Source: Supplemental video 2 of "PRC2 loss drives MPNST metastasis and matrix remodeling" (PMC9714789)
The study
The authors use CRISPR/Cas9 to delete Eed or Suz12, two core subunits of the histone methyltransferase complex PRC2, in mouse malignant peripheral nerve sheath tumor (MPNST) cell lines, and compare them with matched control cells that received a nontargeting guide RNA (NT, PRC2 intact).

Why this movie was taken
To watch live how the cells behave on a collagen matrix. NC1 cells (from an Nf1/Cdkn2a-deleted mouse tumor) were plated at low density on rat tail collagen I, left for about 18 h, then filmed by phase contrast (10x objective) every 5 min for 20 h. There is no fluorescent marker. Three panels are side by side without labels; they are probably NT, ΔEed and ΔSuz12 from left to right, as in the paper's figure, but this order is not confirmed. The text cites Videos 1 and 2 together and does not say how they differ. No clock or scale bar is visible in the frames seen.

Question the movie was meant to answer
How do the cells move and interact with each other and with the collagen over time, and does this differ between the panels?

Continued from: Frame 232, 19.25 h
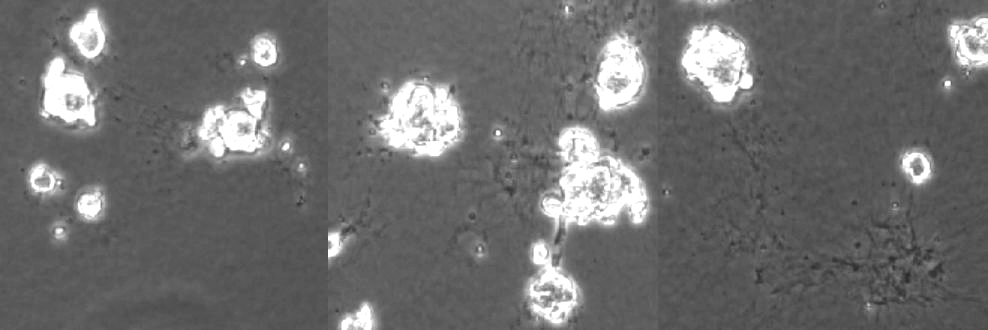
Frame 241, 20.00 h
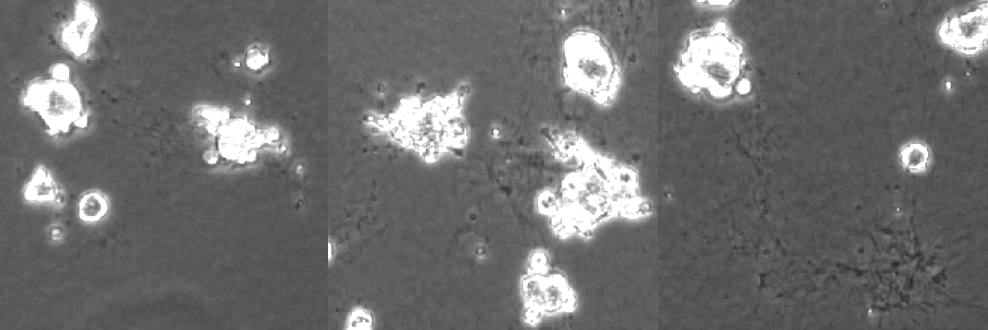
The middle panel's presumed PRC2-deficient mass loses its newest link almost at once. The process to the lower clump still holds at 19.33 h but is gone by 19.50 h, leaving no obvious strand. The mass draws up that edge while the clump moves away, keeping its single, so opposing traction probably beat a weak attachment.

The mass then regrips elsewhere: its rounded upper lobe spreads from 19.67 h into a branched, dark-tipped arm over the speckled gap where the mass tore. The side-cluster half also roughens and grows spikes, one group pointing back toward that gap, perhaps guided by the altered matrix. The upper aggregate draws in its tip, rounds by 19.67 h, then elongates again without contact.

The right aggregate stays compact but sends a short bud back toward the cluster above, touching it only momentarily at about 19.9 h. Its empty strand field keeps the same pattern of strands it had at about 10.5 h, favoring lasting collagen remodeling, though deposited retraction fibers are not excluded.

One left clump takes in a flanking cell and spreads lobes. Presumed NT cells thus remain motile and adhesive, leaving only faint speckling here. This view is a small part of each culture and the panel order is unconfirmed, so the genotype link stays tentative.

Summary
Nf1/Cdkn2a-deleted tumor cells move, adhere and probably pull on collagen through integrins and actomyosin. In the middle and right panels, presumed PRC2-deficient, cells begin as clumps and singles beside dark lines (0 h). Clumps then recruit neighbors, extend along shared strands and repeatedly lose and regain grip. In the middle panel, a bridge to the upper clump forms by 5.33 h and the two merge by 9.75 h. Traction toward separate partners probably tears the mass apart between 12.75 and 12.83 h, leaving speckled matrix between the halves. Later links fail quickly: one to an upper aggregate lasts minutes at about 14.0 h, and one to the lower clump forms by about 19.1 h and is gone by 19.50 h. In the right panel, the aggregate leaves its strand field from about 9 h, takes in a small cluster by 15.25 h and fuses with an upper cluster by 18.33 h, marking its path with specks; a broad contact with another cluster holds only from 18.0 to 18.5 h. Left-panel clumps, presumed NT, reshape, carry a dead cell's remains and exchange cells, and one fuses with a neighbor for over an hour (17.6 to 18.9 h). The two main clumps never merge and no aligned tracts form.

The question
The movie answers partly. It shows clearly that cells in the middle and right panels gather along strands, join, separate and leave altered matrix (5.33, 10.50, 15.25 and 20.00 h). Left-panel cells also move and join, but here leave only faint speckling (15.25 and 20.00 h). The companion movie (Video 1) contains these panels as small parts of wider fields. Across those fields, separate cell objects fall over 20 h by roughly 10–20% on the left, 25–33% in the middle and 30–37% on the right, so joining is more extensive in the presumed PRC2-deficient fields. The right field starts about 60% more crowded than the left, which alone would favor meetings; the middle starts only about 15% more crowded. Faint dark matrix marks build up in all three wider fields, so disturbing collagen is not unique to presumed PRC2 loss; the strongest local difference is long aligned tracts and joining across distance. This fits PRC2 loss increasing traction or adhesion. In NF1-deficient human Schwann cells, PRC2 loss raises adhesion and matrix-receptor genes such as NCAM1 and ITGA8 [PMC11606644], a possible but untested route here. It is not proof: panel order is unconfirmed, each condition has one field, density and clumping differ, lines were present at 0 h, and neither force nor collagen is measured directly.

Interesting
1. The right panel's strand field outlasts the cells by more than 9 h with the same strand pattern (10.50 to 20.00 h). In other collagen gels, cell pairs make bundles that persist after traction is removed, even with matrix metalloproteinases inhibited [PMC5635002], so mechanical plasticity could suffice. Persistence is certain, composition is not, since retraction fibers could contribute. Collagen reflection or second-harmonic imaging with a membrane dye would separate these; removing the cells, and lysyl oxidase or protease inhibitors, would test the mechanism.

2. Aggregates fuse, yet one tears (12.83 h), one sheds a cell as its process detaches (8.42 h), and links fail suddenly. Cohesion may be only slightly stronger than traction, which might let groups release cells. I am confident of the events, moderately of the cause. Traction force microscopy, myosin inhibition and cadherin blocking would test it.

3. Separated cells sometimes reach toward each other before contact (11.33 and 15.25 h), though aligned matrix often failed to secure joining. Collagen may carry directional force, but soluble cues or chance are possible; confidence is low to moderate. Cutting the intervening collagen, comparing thin collagen coatings with gels, applying flow, and scoring orientation across many fields would distinguish these.

